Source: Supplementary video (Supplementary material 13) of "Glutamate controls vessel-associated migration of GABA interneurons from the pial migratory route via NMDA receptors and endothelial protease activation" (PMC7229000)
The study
The authors study newborn mouse cortex, asking how glutamate, NMDA receptors and vessel-associated proteases relate to the migration of GABA interneurons near the brain surface (the pial migratory route) and along cortical microvessels.

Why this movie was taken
It goes with the time-lapse migration experiments. Living 250 µm cortical slices from postnatal day 2 mice were cultured at 37 °C and filmed with a confocal laser scanning macroscope. Cells were loaded with Cell Tracker Green, a general dye not specific to interneurons (green). Vessels were stained separately with isolectin-B4-TRITC, but no separate vessel colour is visible in the frames seen. Single panel, 31 frames; no clock, scale bar or labels in those frames. The methods give one image every 30 min for up to 6 h, which does not fit 31 frames, so the interval is unsure. Genotype and any drug treatment of this slice are not stated.

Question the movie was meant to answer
Do labelled cells in the slice change position over time, and if so, in which directions and relative to which structures?

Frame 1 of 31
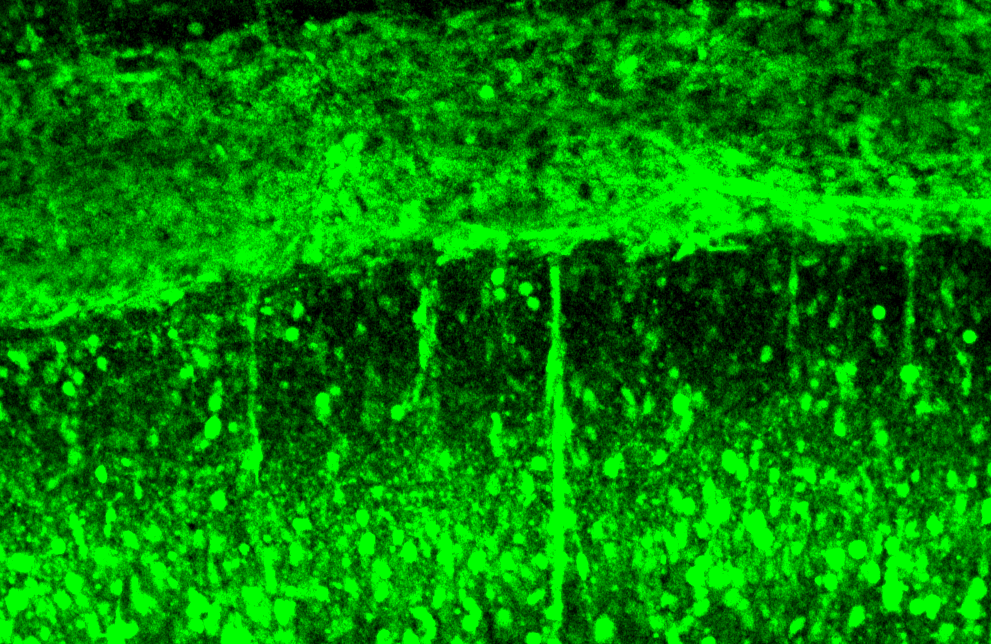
This is living newborn mouse cortex cut across its surface, two days after birth, when excitatory neurons have largely reached their layers but GABA interneurons are still settling. In other work, interneurons born in the ventral forebrain travel tangentially, including through the marginal zone under the pia, then turn radially into the cortical plate. Vessels enter from the pia and could serve as tracks, their endothelial proteases loosening the matrix around a moving cell; glutamate acting on NMDA receptors may regulate that release.

Cell Tracker Green is retained by living cells of any type, so it shows cell bodies without identifying interneurons. The bright, fibrous sheet is probably pia and overlying meninges, perhaps seen obliquely. Beneath it lies a cell-sparse zone, the likely marginal zone or layer I, with a few separate rounded cells, including a small group just under the surface. Deeper, somata crowd together as the cortical plate begins. Several straight processes descend perpendicular to the pia; the thickest, with cells apparently pressed along it, is probably a penetrating microvessel, though without a visible vessel stain radial glial fibres remain possible for the thinner ones.

One frame cannot reveal migration. The isolated subpial cells and those beside the radial tracks are the ones to follow.

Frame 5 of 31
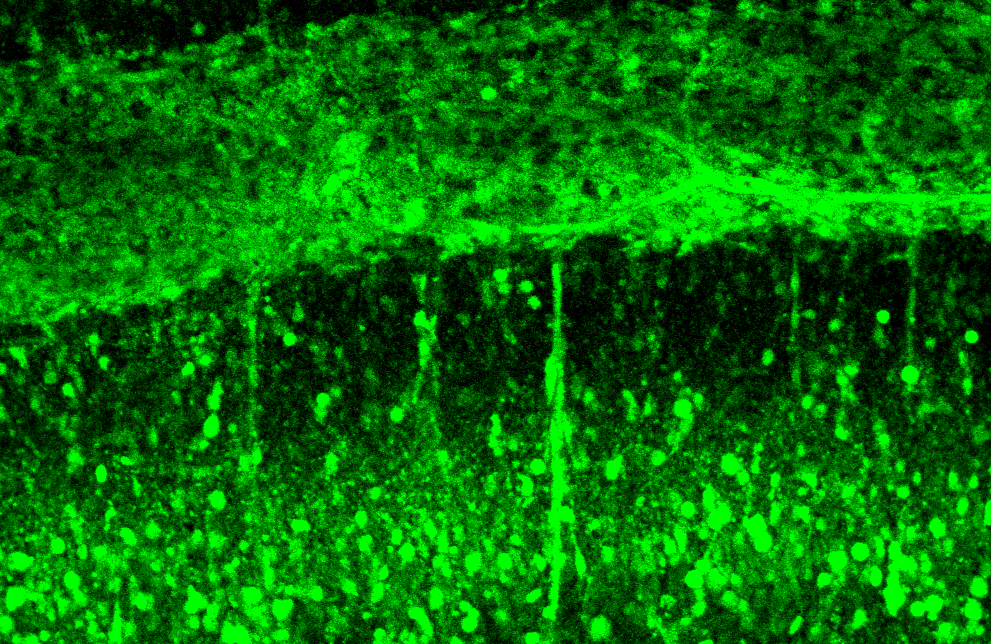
One cell is already migrating through layer I while its neighbours stay put. Just beyond the outermost thin radial track, on the side where the pia is brightest, a compact cell climbs toward the pia. By frame 4 it overlaps the upper end of that track, and by frame 5 it emerges on the vessel-facing side as a long, stretched body lying parallel to the surface. It covers roughly seven cell-body widths, far more than the tissue moves. This path would fit an interneuron joining the subpial route, where such cells in living newborn mice move in many directions [PMC3236753], but a microglial cell is possible because the dye marks any living cell. Whether the cell touched the track or passed in front of it cannot be told.

Most other somata hold their positions. The subpial group keeps its arrangement beside the thick, probable vessel. An isolated upper-layer cell beside the process where the pia dips ends slightly deeper, but a nearby pair shifts by a similar amount, so this is probably tissue movement. They may be settled neurons or glia, or migrants between steps.

The meninges and several processes dim, more likely through bleaching, dye loss or slight focal drift than retraction.

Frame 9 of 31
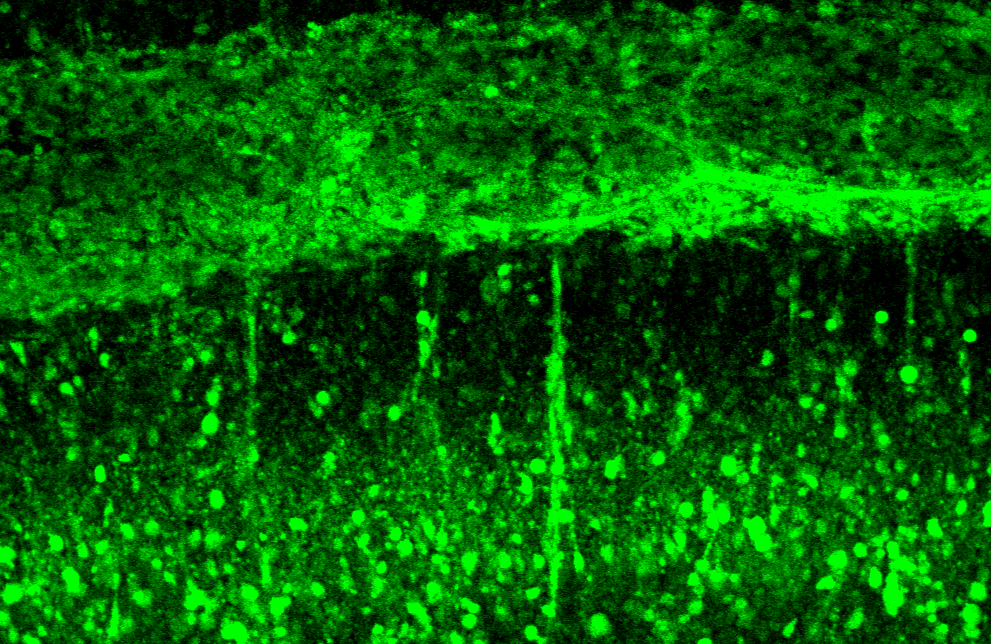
The migrating cell now crosses layer I and then turns inward. It leaves the outermost thin track, extends a fine process toward the next one at frame 6, and its long body follows along the pia within a frame or two. By frame 8 it bends away from the surface, and by frame 9 it reaches a round layer I cell between the two thin tracks. It covers eight or nine cell-body widths while the round cells on either side stay still. A process that leads and a body that follows, then a change from tangential to radial travel, are what interneurons do before entering the cortical plate in other work [PMC11412908], though this cell's identity is not shown. A second, dimmer, elongated cell between the close-pair track and the vessel moves about four widths toward the subpial group by frame 8, then fades from view.

Elsewhere cells are lost in place. One of the close pair beside the probable vessel disappears between frames 6 and 7, and its partner shrinks abruptly in the next step. A large round cell at the top of the cortical plate dims, leaving an elongated profile. Membrane rupture could release dye this suddenly; leaving the optical section would look similar.

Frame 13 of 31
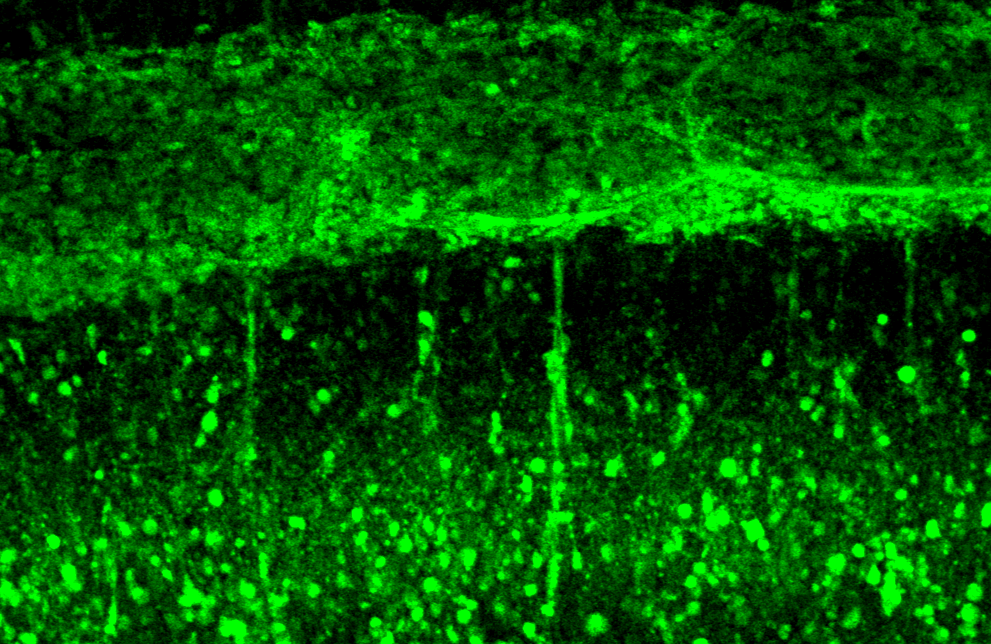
The migrating cell completes its inward turn. From the round layer I cell between the two thin tracks it descends about five more cell-body widths, and by frame 13 it merges with crowded somata at the top of the cortical plate, where it can no longer be followed. This carries it from the subpial route to the plate, the radial step known for interneurons of the marginal zone [PMC3236753]. The round cell it passes shrinks to a small remnant over the same two steps. Contact injury, engulfment by a motile microglial cell or coincidence could explain that, and nothing here separates them.

A second, dim cell climbs the other way, rising about three widths toward the pia between the process where the pia dips and the next radial track, so traffic is not all inward.

One subpial cell near the probable vessel also moves, but less. Elongated parallel to the surface, it approaches the vessel by about half a cell body while its dimmer neighbour stays. Part of its rise is shared with the pia, and without a resolved leading process a shape change remains possible. Most other cells along the vessel and in the cortical plate stay put.

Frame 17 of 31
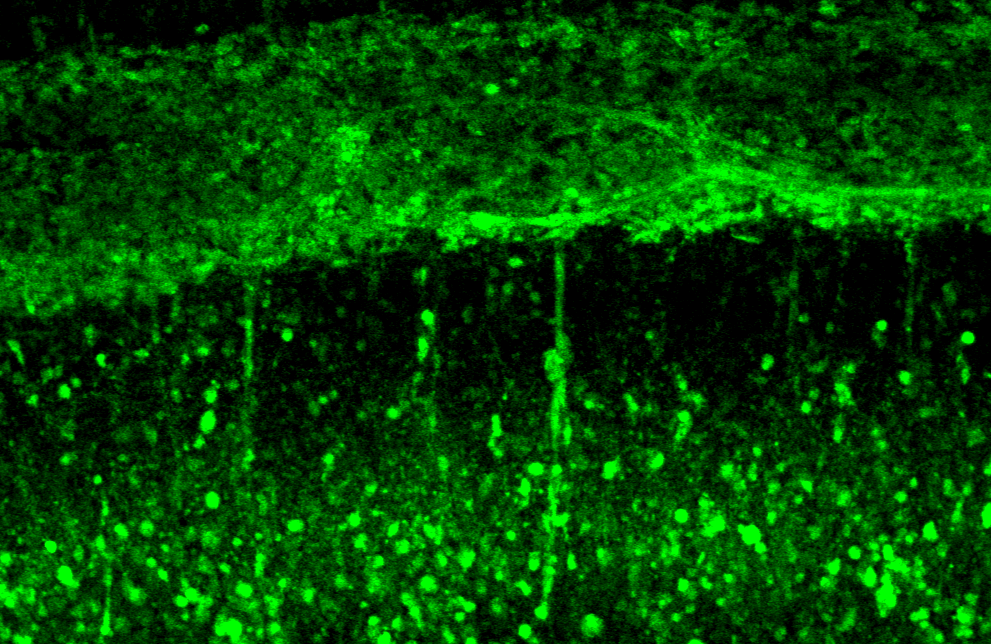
Another dim cell now travels along layer I, while a climbing cell pauses with its process extended. The first becomes visible below the subpial group and moves about four cell-body widths tangentially toward the thick, probable vessel, passing beneath stationary neighbours. The second, between the process where the pia dips and the next track, gains about two more widths toward the pia and then stops as a small round soma. A fine process runs obliquely ahead of it to the surface at frames 16–17. In other work, interneurons extend a leading process and wait before the nucleus jumps forward, so this pause is expected of saltatory migration, although the cell type is unproven.

Two of the largest, roundest cells, one in lower layer I below the radial process where the pia is brightest, the other at the top of the cortical plate, change together in one step. The first collapses to a smaller bright profile and the second leaves faint fragments, while their neighbours stay sharp, so general refocusing is unlikely. Swollen cells releasing dye would fit, but no death marker is shown.

The elongated subpial cell gains almost no ground. Deep cells and the vessel's lower end shift sideways together, which is tissue deformation.

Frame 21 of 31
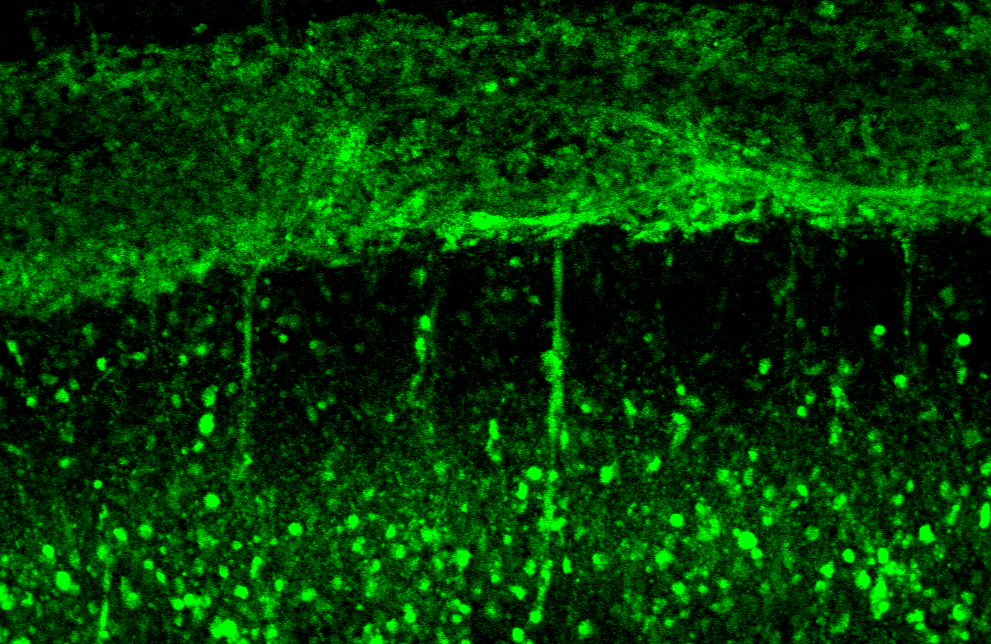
Both travelling cells advance in this interval. The one moving along layer I passes the line of the thick, probable vessel at frame 18, reappears on its far side and turns toward the pia, covering about seven cell-body widths in all. It crosses the vessel instead of following it, though a single optical section cannot show whether they touch. The other, waiting between the process where the pia dips and the next track, holds its soma still through frame 19 with the fine process reaching the surface. At frame 20 the soma stretches into the line of that process, and by frame 21 it is about two widths nearer the pia. A wait followed by a jump along a preformed process fits nucleokinesis, the pulling of the nucleus toward the leading process by the cytoskeleton.

The elongated subpial cell becomes rounder and smaller without further advance, so its earlier shift may have been a shape change.

Other cells lose dye in place. A small round layer I cell beside the process where the pia dips shrinks to half its area between frames 18 and 19, then persists as a bright remnant, while a cortical plate cluster and a deeper cell dim more gradually. Cells along the vessel and in the plate shift together as the slice deforms.

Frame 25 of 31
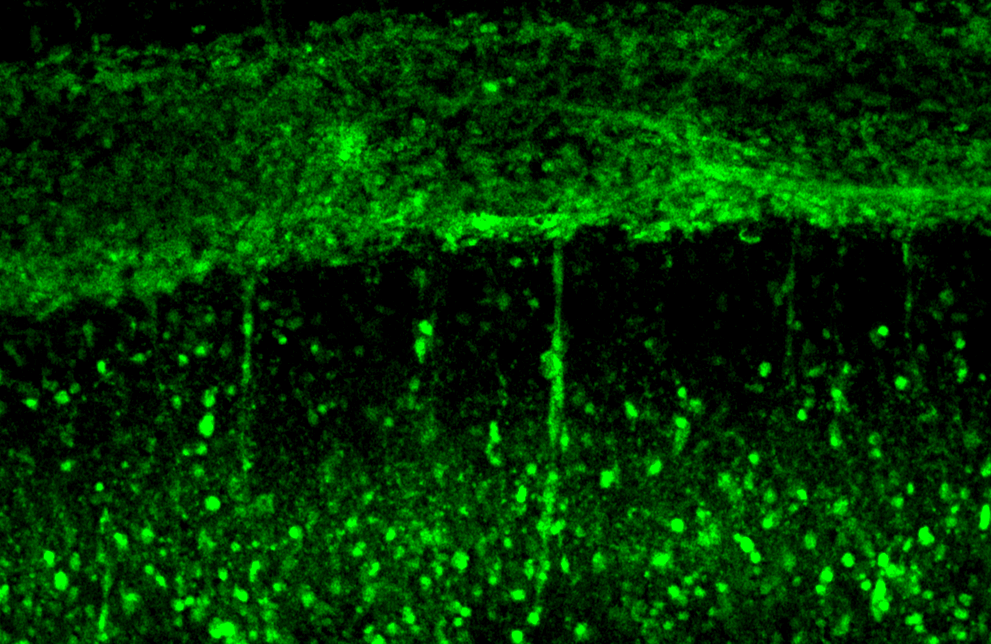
The two outward-moving cells reach the meningeal edge. The one that had jumped along its process, between the process where the pia dips and the next track, advances about three cell-body widths as a slender body, touches the pia at frame 24 and can no longer be separated from it at frame 25. The one that crossed the probable vessel climbs into the same border by about frame 23. For an interneuron, this would return it to the subpial route; for a microglial cell or border macrophage, the meninges could be the destination. The bright meningeal sheet hides what either does next.

Other cells shrink in place. The large round cortical plate cell between the probable vessel and the thin tracks, where the pia is brightest, condenses into a small elongated body, while its neighbours hold position. A layer I cell beyond the last of those tracks drops to a smaller remnant more abruptly. Volume collapse after swelling or membrane damage would fit both; loss of focus could mimic it.

The upper cell of a close pair on the next radial track, toward where the pia dips, creeps deeper by half a soma or less, perhaps a shape change. One thin process sharpens as the vessel's deep end fades, more likely slice tilt than growth or retraction.

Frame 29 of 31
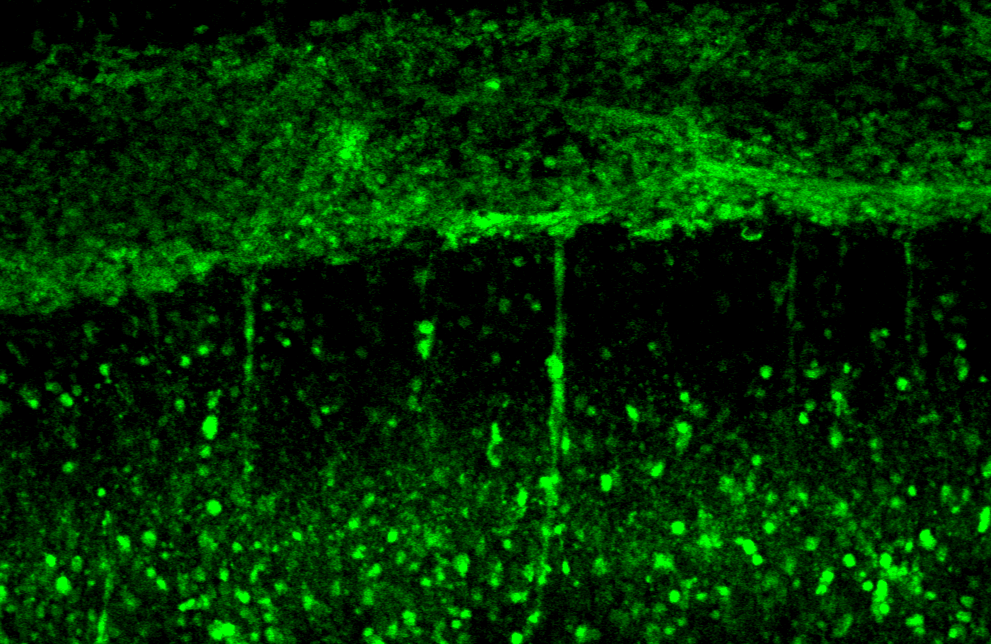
Two further cells climb toward the pia between the two thin tracks, where the pia is brightest. A small compact cell rises from below a stationary elongated neighbour, overlaps it at frame 28 and emerges on its pial side at frame 29, a gain of about two and a half cell-body widths. A fainter, slender cell higher in layer I gains about three. On the other side of the probable vessel, a slender oblique cell shifts about two widths outward and becomes round by frame 28. Neighbouring somata barely move, so these are individual movements, consistent with radial migration, although neither neuronal identity nor contact with the tracks is shown.

A cell attached to the thick, probable vessel changes shape but does not migrate. It starts broad and dim with a brighter rim, then within about one frame becomes compact and bright, drawn closer to the vessel. Cytoskeletal contraction or loss of volume could do this, in a pericyte, microglial cell or interneuron.

The close pair on the thin radial track does not continue inward; its upper cell broadens against its partner. A bright round layer I cell between the two thin tracks keeps its place, then shrinks and fades sharply in the last step. Sudden leakage would fit; leaving the optical section remains possible.

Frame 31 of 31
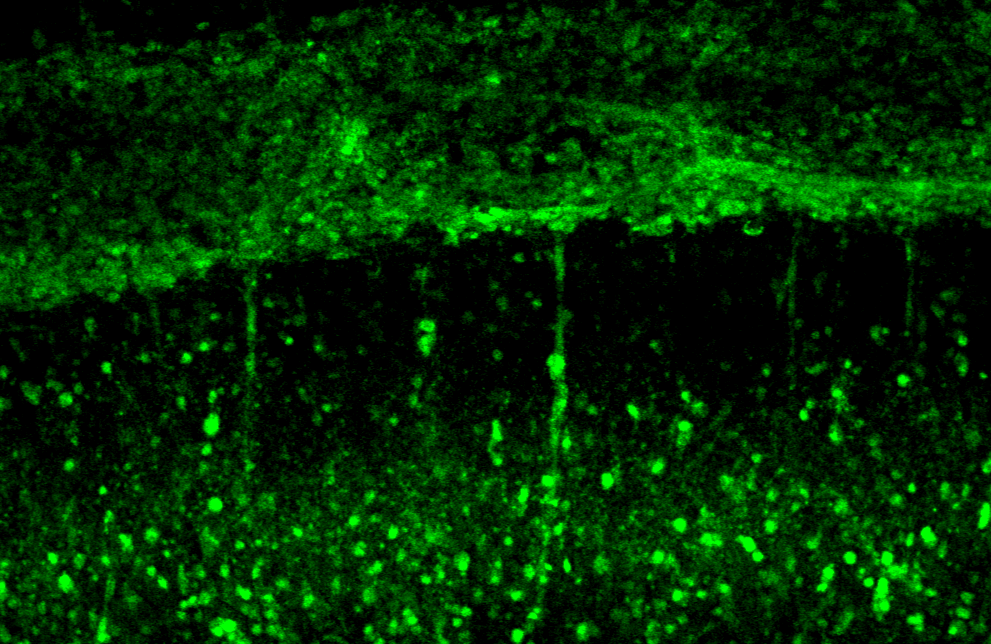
The movie ends with cells still migrating. The small compact cell between the two thin tracks pulls clear of its elongated neighbour and climbs more than two further cell-body widths toward the pia in two steps, while that neighbour and the other round cells around it stay in place. Its body remains round and sharp throughout, so this is displacement, not a change of focus. The fainter cell above it also moves about two widths outward. Their cell type is unknown: young interneurons and microglia could both move this way.

The round layer I cell between the probable vessel and the next thin track, on the side where the pia is brightest, holds its position, then in the last step collapses to less than half its area. Sudden dye leakage from a damaged cell would fit, though a focal shift could contribute because the meningeal outlines change too.

The upper cell of the close pair becomes a bright rim around a dimmer centre without advancing. The compact vessel-attached cell keeps its depth, while the vessel below it looks more bent, probably from tissue deformation or a changed optical plane. Migration is therefore individual and continues to the end, but most somata are anchored and none is seen following the vessel.

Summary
In newborn cortex, interneurons can travel under the pia, then turn inward. Here Cell Tracker Green shows living cells of any type beneath a meningeal sheet, with layer I, the cortical plate and radial processes, the thickest probably a vessel (frame 1). Times are frame numbers because the interval is uncertain.

Most somata stay anchored, but several small or slender cells migrate among them. One moves under the pia past the outermost thin track, crosses layer I and turns inward to the top of the cortical plate, nearly twenty cell-body widths in all (frames 3–13). A second travels along layer I, passes the vessel and climbs to the meninges (13–23). A third climbs, pauses with a fine process reaching the pia, then jumps along it (9–24). Two more are climbing at the end (24–31). Meanwhile bright cells shrink or lose signal in place, sometimes in one step (6–8, 14–15, 18–19, 30–31). The slice also deforms: the pial edge moves outward and the deep tissue shifts sideways and, on the side where the pia is brightest, inward, so movements under about one cell body mean little.

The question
Yes: some labelled cells change position independently of the tissue. They move tangentially under the pia, inward from layer I toward the cortical plate, and outward toward the pia. In living newborn mice, marginal-zone interneurons likewise move in many directions, with about 40% stationary over an hour [PMC3236753]. The travellers here pass radial tracks and the probable vessel, but none is clearly seen following a vessel, and contact cannot be judged in one optical section. The subpial cell nearest the vessel moves only about half a cell body in frames 9–13, then stalls. Interneuron identity, speed and dependence on NMDA receptors or proteases cannot be judged.

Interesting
The inward-turning cell sends a fine process ahead before its body follows (frames 6–7), and the climbing cell waits and then jumps (16–21). Both fit interneuron migration; microglia are the main alternative. I am confident of the movement, moderately sure of neuronal behaviour. GAD67 and Iba1 reporters would decide, and an NMDA receptor blocker would test whether glutamate drives it.

Bright, round cells collapse in place while neighbours remain. Sudden losses outnumber sudden appearances about three to one, which favours dye release over wandering focus, on top of a general fading. I am fairly sure of the loss, less of death. Propidium iodide with z-stacks would separate rupture from focal change.

A cell on the probable vessel turns from broad to compact (frames 26–27). It could be a contracting pericyte, a microglial cell or a rounding interneuron. I am fairly sure of the shape change, unsure of identity. PDGFRβ and Iba1 markers with a vessel stain would decide, and vessel diameter would test constriction.

